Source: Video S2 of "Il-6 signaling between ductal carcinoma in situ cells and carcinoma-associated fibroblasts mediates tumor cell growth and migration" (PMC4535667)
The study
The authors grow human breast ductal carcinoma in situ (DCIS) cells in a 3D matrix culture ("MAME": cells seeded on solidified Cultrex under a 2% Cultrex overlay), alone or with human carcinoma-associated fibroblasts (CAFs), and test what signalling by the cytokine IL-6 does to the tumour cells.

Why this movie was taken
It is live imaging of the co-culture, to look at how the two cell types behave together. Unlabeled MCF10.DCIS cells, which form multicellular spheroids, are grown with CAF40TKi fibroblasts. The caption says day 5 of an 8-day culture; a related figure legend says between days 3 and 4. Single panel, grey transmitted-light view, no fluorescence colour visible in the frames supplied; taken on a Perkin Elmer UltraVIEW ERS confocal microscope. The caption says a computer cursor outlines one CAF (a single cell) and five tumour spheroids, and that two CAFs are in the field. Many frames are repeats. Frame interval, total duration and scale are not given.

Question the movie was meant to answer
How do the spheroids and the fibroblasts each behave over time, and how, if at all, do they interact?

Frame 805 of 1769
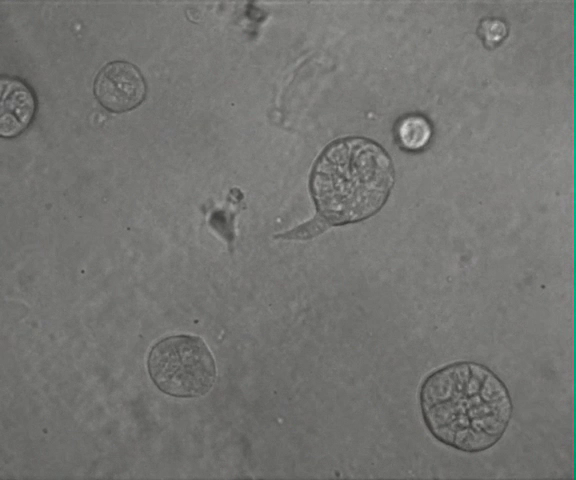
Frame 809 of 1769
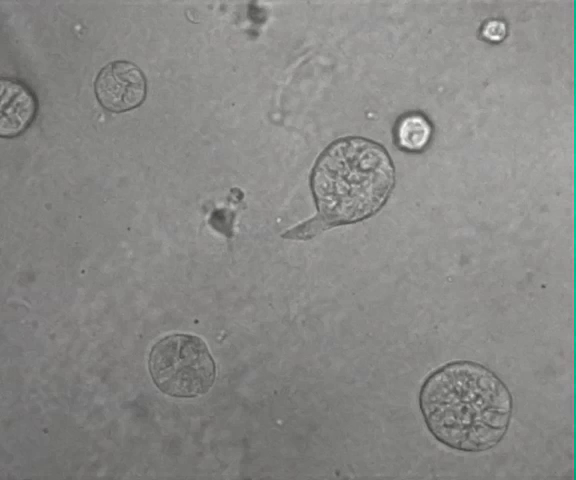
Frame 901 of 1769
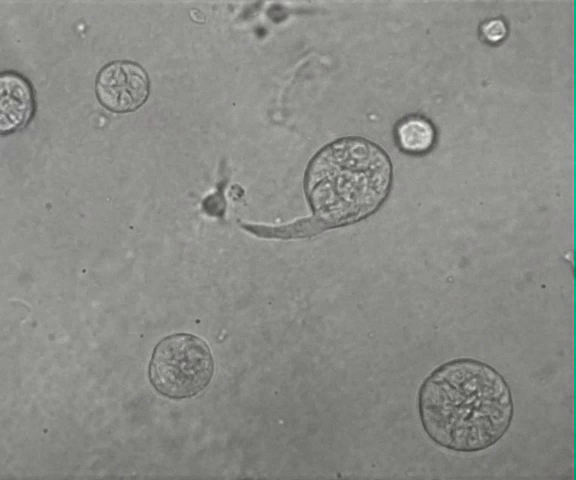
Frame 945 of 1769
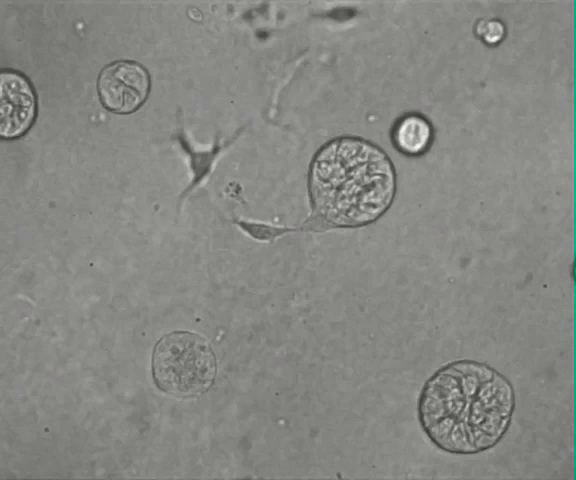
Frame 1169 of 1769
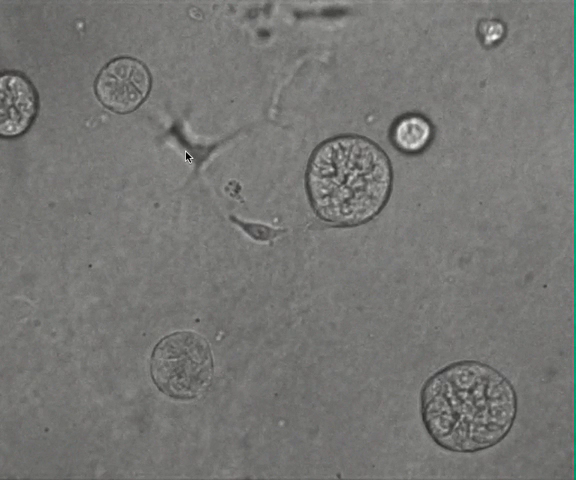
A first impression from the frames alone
A tethered protruding cell collapses into a ball, re-extends longer, then resolves into two units. Seen: the spindle retracts (809), becomes a smooth ball on a stalk (859) and returns as a longer curved spindle (901). It then shows a compact front cell and a conical base joined by a narrowing link (945), which is almost gone at 960-1169. The replay shows the same sequence (1485-1569). Inference: this could be mitosis during exit from the spheroid, with one daughter outward and one at the spheroid. That would be a way to create a leader and follower pair. Loss of adhesion followed by renewed protrusion is the main alternative. No chromosomes or cleavage furrow are visible.

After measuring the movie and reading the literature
Invading tumour cell may divide mid-exit
In one event, a cell poking out of a tumour ball toward a fibroblast rounds up and is then replaced by two units, probably by dividing; one stays outside as a spindle on a thin tether and the other shrinks back toward the ball.

One cell (1 event, 1 spheroid, 1 movie) protrudes from the lower corner of the central tumour spheroid behind a departing fibroblast, rounds up, re-extends and is then seen as two units. I confirm that sequence. Division is the likeliest reading, about 0.62, but the test that would decide it, a DNA and lineage label, does not exist here.

Before the event the protrusion is a spindle with one nucleus-like outline (1495-1504). It blunts into a smooth ball on a clear stalk. The movie holds this picture from 829 to 886, so its apparent duration is editing. In the ball I could not make out the nuclear outline. At 892 a notch appears in the middle of where the ball had been, and at 1519 a sharp interface lies at the same place, with a dark unit in front, a nucleus-like unit behind it and the stalk still behind that. Later both units show nucleus-like outlines; the front one becomes a spindle on a thin tether and the rear one shrinks into the spheroid. The front unit settles near half the ball's volume (8.5-8.8 against 15.5-16.6 thousand px3).

Several results go the other way. No metaphase plate is seen. Front and middle units together measure about 1.5 times the ball, as expected if a neighbour was already there, although stalk and spheroid edge inflate the figure. The width profile has no minimum at the notch. A stalk and septum already exist at the ball stage. Two pre-existing neighbours therefore keep about 0.27. What argues against them is that the interface lies about 17 px inside the ball and the stalk remains behind it.

The cell is probably tumour: it emerges from the spheroid, and fibroblasts alone take up almost no EdU. It could still be the second fibroblast. The replay is the same recording, and none of 3 other movies can test the event.

In the source paper, Fig 4c is an earlier still, and the passages read describe a CAF leading the spheroid, not this event. The nearest work opened, PMC11348062, finds mitotic cells enriched at the front of invading strands; PMC4872764 shows cells dividing round in Matrigel; PMC9214262 shows leaders dividing into leader and follower. Only the setting is left as new. Whether division causes the separation is untested. A histone reporter with separate tumour and CAF labels would settle it.

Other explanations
(1) Two pre-existing neighbours, with the ball cell re-extending whole and the stalk cell following it: about 0.27. For: stalk and septum exist at the ball stage; the notch at 309-310 in 889/1513 resembles the one at 293 in 892; front plus middle volume is about 1.5 times the ball; no width minimum at the notch; a stalk nucleus could be hidden. Against: the interface would jump about 17 px in one sampled step with a stalk still behind it, and the front unit would have to lose about half its apparent volume. 
(2) Loss of adhesion and renewed protrusion of one cell: about 0.08. For: rounding is not specific to mitosis; no plate. Against: two units with nucleus-like outlines afterwards. 
(3) Editing, compression or other: about 0.03. The held still is a pause. 892 and 1516 are poorly explained as mixes of neighbours (R2 0.58 and 0.50), but 1507, 826 and 1519 are partly explained (0.77-0.85), so those intermediates may be partly blended.
Separate question, identity: the cell could be the second CAF, about 0.15. For: fibroblast-like final spindle; caption counts two CAFs. Against: a dark out-of-focus cell at the top can be the second CAF; it emerges from the spheroid.

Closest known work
Nearest: PMC11348062 (opened by passages): mitotic cells are enriched at the leader position of invading MDA-MB-231 and PyMT strands, and cells move to the tip before dividing. Same: division at the invading front of a spheroid. Differs: other cells and collagen, no CAF; the passages read do not describe one daughter leaving and the other returning. 
PMC4872764 (opened by passages): HT1080 and MDA-MB-231 all divide round in Matrigel; in collagen over 95% withdraw protrusions first. Same: retraction and rounding in 3D. Differs: not a cell tethered to a spheroid. 
PMC9214262 (opened by passages): zebrafish neural crest leaders divide into a distal leader (30% bigger) and proximal follower. Same: outward/inward pair. Differs: embryo, fate and size measured. 
PMC7887597 (opened by passages): mitotic cells push collagen along the division axis. 
PMC5548250 (tip cell division in angiogenesis; could not be opened). PMC6342997 (abstract only).
Left as new: only the setting, a probable division at the tether between a DCIS spheroid and an exiting cell behind a CAF, in 1 event.

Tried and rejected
Averaging the held ball frames for a metaphase plate: none seen. Volume conservation over both units: sum about 1.5 times the ball, against simple division or unusable. Automatic width minimum for a furrow: none found, and the profile is disturbed by the bright dot at (279,221) and the spheroid, so it cannot exclude one either. Counting the replay as a repeat: same recording. Timing from 829-886: held still. S3 segmentation as negative control: incomplete masks, not used. Recovering dropped frames: not permitted. Costa 2016: not available. Searches on MDCK chains and mitosis-associated dispersal gave no closer match.

